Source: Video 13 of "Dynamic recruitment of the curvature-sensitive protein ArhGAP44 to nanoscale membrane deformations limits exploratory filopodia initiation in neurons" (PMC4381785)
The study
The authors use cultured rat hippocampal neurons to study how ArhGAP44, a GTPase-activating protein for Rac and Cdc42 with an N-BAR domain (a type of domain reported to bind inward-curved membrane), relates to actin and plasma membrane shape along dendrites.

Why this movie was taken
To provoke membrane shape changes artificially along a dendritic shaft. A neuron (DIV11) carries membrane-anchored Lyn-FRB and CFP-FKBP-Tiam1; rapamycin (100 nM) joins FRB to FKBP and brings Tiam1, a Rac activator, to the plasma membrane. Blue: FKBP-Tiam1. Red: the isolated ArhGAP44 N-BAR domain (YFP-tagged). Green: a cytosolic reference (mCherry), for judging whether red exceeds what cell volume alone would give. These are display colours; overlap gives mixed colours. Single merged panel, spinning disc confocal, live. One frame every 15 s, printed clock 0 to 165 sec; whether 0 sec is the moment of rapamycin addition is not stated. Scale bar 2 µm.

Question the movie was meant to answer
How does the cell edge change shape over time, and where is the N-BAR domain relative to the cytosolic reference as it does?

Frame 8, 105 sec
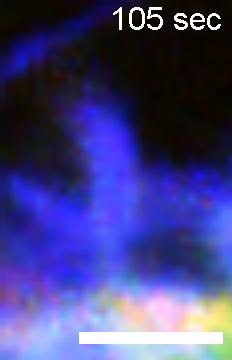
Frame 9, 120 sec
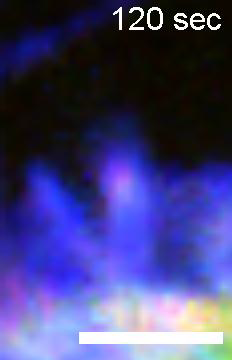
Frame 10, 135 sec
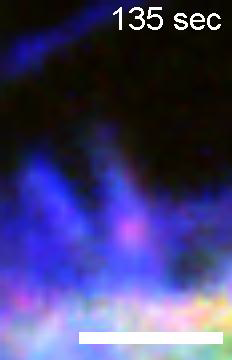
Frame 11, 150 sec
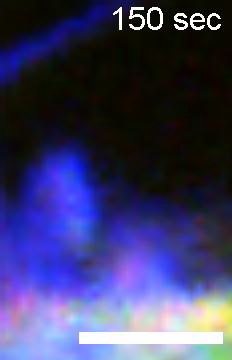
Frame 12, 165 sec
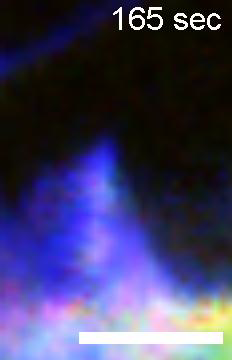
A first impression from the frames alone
A compact N-BAR patch appears only once the protrusion is collapsing and takes up positions successively closer to the shaft. Seen: no comparable patch stands out while the lobe grows (0-75 sec). At 120 sec a compact N-BAR-rich patch lies mid-column, at 135 sec it is brighter and nearer the shaft, and at 150 sec it is at the base of the remnant. Earlier notes put its N-BAR:mCherry ratio at about 1.5, 2 and 1.5 times that of ordinary protrusion membrane. Known: N-BAR domains can bind curved membrane, and collapsing sheets can fold or be internalized. Inference: the isolated domain, with no GAP activity, may gather on tubules, folds or vesicles formed as surplus membrane is pulled in, which would be an interior collapse-linked site rather than the inward-bent outline the experiment was designed to probe. Identity across three frames is assumed, and the display scaling of each colour is unknown.

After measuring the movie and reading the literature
Curvature-sensing protein gathers as one neuron protrusion collapses
In one collapsing artificial protrusion on a nerve cell, a membrane-curvature-sensing protein fragment concentrated in a bright spot seen successively nearer the cell, an event that the authors already show and plot.

The tests that would decide the cause cannot be run here: no inert membrane marker, no actin or endocytic marker in this cell, and no curvature-binding mutant. What follows concerns one protrusion.

Activating Rac at the membrane makes a sheet-like protrusion swell from the dendrite and then collapse. The first reader saw a compact spot of the isolated ArhGAP44 N-BAR domain appear during collapse and take positions nearer the shaft. The pixels bear this out in 3 of 12 frames. The spot, about 0.4 µm wide, lies in the column at 120 s, lower and brighter at 135 s, and at the base at 150 s. Its N-BAR:mCherry display ratio is about 1.6, 2.1 and 1.6 times the rest of the protrusion and stays above 1.4 under shifted backgrounds. Drift, repeated frames and misregistration do not explain it.

Several measurements narrow the claim. A second lobe to the right collapses between 105 and 165 s without a patch, so the count is 1 of 2 collapses, although that lobe is dim and cropped. mCherry also forms a spot at 120 s; 135 s is the clean case. Weaker accumulations occur earlier at the base and edge and again at 165 s after re-extension. The spot lags the tip by roughly 0.4-1.25 µm, and the lag grew from 120 to 135 s, so neither a tip-bound nor a free interior structure is shown. Continuity over 15 s gaps is assumed.

The interior fold, tubule or vesicle reading is untested. At this resolution it would look much like the inward deformation the authors propose. Their other experiments favour actin-dependent bending: actin and MLCK inhibitors lower N-BAR in patches, and nanocone puncta of full-length R291M do not follow a membrane marker. N-BAR is also enriched at actin-rich dendritic tips outside this assay, so collapse is not a requirement.

The source paper already contains the finding. Its text cites enrichment at retracting lamellipodia for Video 13. Figure 5-figure supplement 2C shows this same protrusion with arrowheads on the spot, and the kymograph in 2D plots the ratio near 2 stepping towards the shaft, on a clock about 30 s earlier. The assay Methods give no exposure order. No other movie repeats the assay.

Verdict: real in one event, already figured and plotted by the authors, with an untested membrane-retrieval alternative. Low interest as a new finding.

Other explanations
1) Fold, tubule or endocytic structure made from surplus membrane (first reader's inference). For: compact, about 0.4 µm (near the optical limit), inside the outline, lag behind the tip grew between 120 and 135 s. Against: no endocytic or membrane marker; a fold pulled inward is hardly distinguishable from the authors' inward deformation. About 20% as a distinct structure.
2) Thicker or crumpled membrane that would enrich any membrane binder. For: mCherry also peaks at 120 s; no inert membrane control; Tiam1 saturated. Against: at 135 s the ratio is about 2.1x with little green rise (1.9-2.4 over background settings). About 15% as the main cause.
3) Binding to a local actin-rich structure independent of curvature. For: N-BAR enrichment follows actin-rich sites. Against: nanocone puncta do not correlate with LifeAct (full-length R291M). About 7%.
4) Sequential-exposure offset on a moving structure. For: the 0.13 µm offset at 120 s would need about 3 s at about 45 nm/s; exposure order is not given in the assay Methods. Against: does not explain 135 s; static shaft in register. About 5% as the whole cause, likely a contributor at 120 s.
5) Pre-existing N-BAR vesicle: nothing comparable in the column at 105 s. About 3%.

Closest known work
PMC4381785 (source, opened: checks and figures) is the nearest: same event, same ratio, same movement to the base. It calls the site an inward plasma membrane deformation; whether it is instead an interior fold or vesicle is left unresolved, and that question is all that remains. PMC10499897 (passages opened): the PX-BAR protein Snx33 prefers inward-curved membrane in migrating immune-like cells; same principle, different protein and site, no collapse. Galic et al. 2012, Nat Cell Biol (cited in the source for N-BAR binding to inward-curved membrane): not read; a guessed id failed and searches did not return it. PMC6549137 (not opened, search abstract only): FBP17 induces tubules in cortical neurons; different protein.

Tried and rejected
N-BAR:Tiam1 ratio (blue saturated). Channel misregistration (shaft in register; phase correlation on the protrusion was erratic in x and not used). Duplicate frames and shaft drift (none). Integrated excess (annulus at 150 s contaminated by the shaft, not relied on). My first statement that the patch simply travels with the tip: withdrawn, since the lag depends on threshold and grew from 120 to 135 s. Repetition in the same field: the right lobe collapses without a patch. Other movies: none has the assay.

